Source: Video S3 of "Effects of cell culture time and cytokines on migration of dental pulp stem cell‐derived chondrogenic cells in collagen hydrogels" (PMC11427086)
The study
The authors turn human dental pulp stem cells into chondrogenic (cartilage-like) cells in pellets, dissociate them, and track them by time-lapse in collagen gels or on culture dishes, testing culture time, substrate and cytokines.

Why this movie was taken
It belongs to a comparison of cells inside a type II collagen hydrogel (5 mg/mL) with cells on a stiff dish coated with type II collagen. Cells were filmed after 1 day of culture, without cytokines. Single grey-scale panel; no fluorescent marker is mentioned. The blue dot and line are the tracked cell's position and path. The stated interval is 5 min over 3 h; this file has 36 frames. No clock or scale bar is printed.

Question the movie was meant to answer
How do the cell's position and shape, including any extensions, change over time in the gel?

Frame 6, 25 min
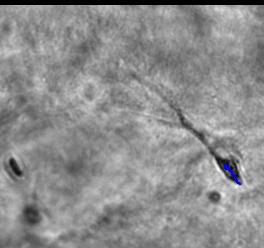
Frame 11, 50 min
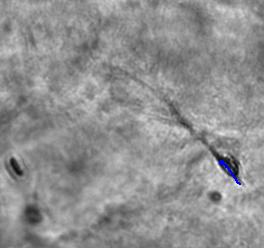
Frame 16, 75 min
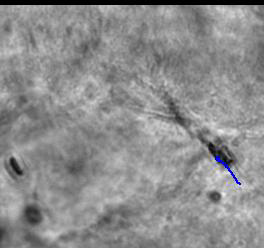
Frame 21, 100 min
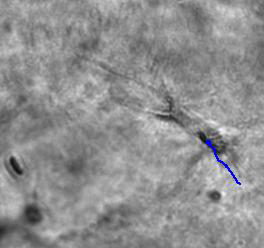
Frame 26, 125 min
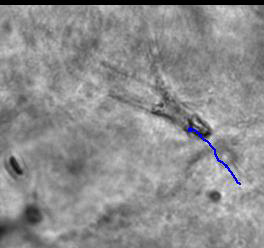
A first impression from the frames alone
The soma stalls at a fixed gel feature, crosses it slowly, and closes its rear once past it. Seen: faint dark streaks flank the process at one site from 0 min and are still there after the cell has left (120-175 min). The front of the soma stops about there at 20-50 min, the soma occupies the site at about 60-110 min, and the rear closes up at about 115 min, roughly when the body has cleared it. The notes invoke a tight pore but do not tie it to a visible structure. Inference: a collagen fold, dense bundle or gap edge may act as a local gate, setting the stall and the timing of rear release. The streaks may instead lie above or below the cell plane, so the coincidence could be by chance.

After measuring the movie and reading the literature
Cell pauses near a gel line; gate unproven
One cartilage-like cell in a collagen gel paused for about 40 minutes just short of a fixed dark line and then passed it, but this single event cannot show that the line held the cell back, and the timing of its rear does not match a release there.

One cell, one stall and one crossing are available, and the decisive tests (a z-stack, collagen imaging, a nuclear label, more crossings) cannot be run. The gate idea therefore stays untested as a cause.

What is seen: a chondrogenic cell in a type II collagen gel draws its rear forward, pauses, and moves on along a process it had already extended. A dark streak on one flank and a patch on the other are there at 0 min, and the streak holds its place within about 1 px in 36 of 36 frames. They look like a lambda with its apex near the path. Only 2-5% of random short lines cross so strong a ridge.

The pause is real. The rear creeps at 0.08 um/min from 15 to 55 min, about 25 um behind the streak.

Evidence for a gate: the front of the thick body stays just short of the apex from 10 to 65 min and then appears to jump ahead. Body width dips to 0.61-0.88 of its neighbours near the apex, and the rear has a brief slow spell at s = 68.5. Each has a caveat: the front is a taper that depends on threshold, the static patch lowers the width measured there, and an equal slow spell occurs earlier, away from the streak.

Evidence against: the bulk of the cell moves fastest after the stall while passing the apex, about 0.5 um/min, where a gate predicts slow passage. Width is not reduced at the streak itself. The streak shifts by 0.2 um or less, although the method recovers injected half-pixel shifts. The rear restarts at 55-60 min, long before it clears the site at about 120 min, and its largest step comes 14-22 um beyond. The apparent closing of the rear at 115 min is partly the cell leaving the overlying patch.

So the marks and the pause are confirmed, slow crossing and rear release at the site are not, and whether the line held the front cannot be told. The likeliest reading is ordinary stop-and-go migration beside a gel line, perhaps a fold the cell itself drew earlier; that last part is inference. The other gel cell crosses no such line and the dish movies have no gel, so there is no repeat.

Fig. 3c shows this cell and the streaks without comment; no other figure or text passage deals with stalls. Pausing at pores followed by fast release is known from labelled nuclei in PMC6627020. What is left as new is one unproven coincidence.

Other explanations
1. Narrow place at the lambda apex (s about 65) holding the body front (about 0.2). For: front hold and jump, width ratio 0.61-0.88 at s 62-64, rare line. Against: front is a threshold-dependent taper already there at 10 min; bulk does not slow through it; no streak displacement; the patch biases width there; timing of rear retraction does not fit.
2. Permanent fold drawn by the cell's pull before filming, not a gate (about 0.15). For: rare line meeting the path, present at 0 min. Against: no relaxation when the cell leaves, though a plastic fold would not relax. Compatible with the best explanation.
3. Line above or below the cell, pure superposition (about 0.25; also part of the best explanation). For: unchanged as the cell passes. Against: 2-10% chance crossing.
4. Focus, drift or tracking artefact as cause of the stall (about 0.03): rear measured from pixels, background sharpness nearly constant.
Rivals 2 and 3 overlap with the best explanation, so the figures do not sum to 1.

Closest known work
PMC6627020 (passages opened) is nearest: HT1080 cells in collagen and microdevices slow while the nucleus deforms at a pore, then accelerate with rear release and nuclear rounding. Same: pause then advance in collagen. Differs: labelled nuclei, measured pores, many cells, speed peak locked to nuclear rounding. Left as new here: only a visible gel line near one stall, with cause untested.
PMC7674772 (passages opened): collagen inhomogeneity alters cancer-cell invasion; population level.
Abstract only: PMC4643399, PMC11338266, PMC7480866, PMC10881163.

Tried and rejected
Blue-dot auto-tracking jumped along the line on long paths, so its speeds were not used. Fronts by absolute difference were unusable, since late frames contain the cell ahead. Streak darkening at 105-125 min (depth about 66 to 79) was not taken as compression: position is unchanged and the body edge is close by. A neck at s about 82-92 at 55-100 min (threshold 30) disappears at threshold 20 and in the averaged ratio is only 0.84-1.09 (thresholds 20, 30), so it was dropped. Other gel patches shift by -1.7 to +0.9 px; drift and traction cannot be separated. My first draft said rear speed rose without a dip and that there was no narrowing; the finer test contradicts both, and they are withdrawn.

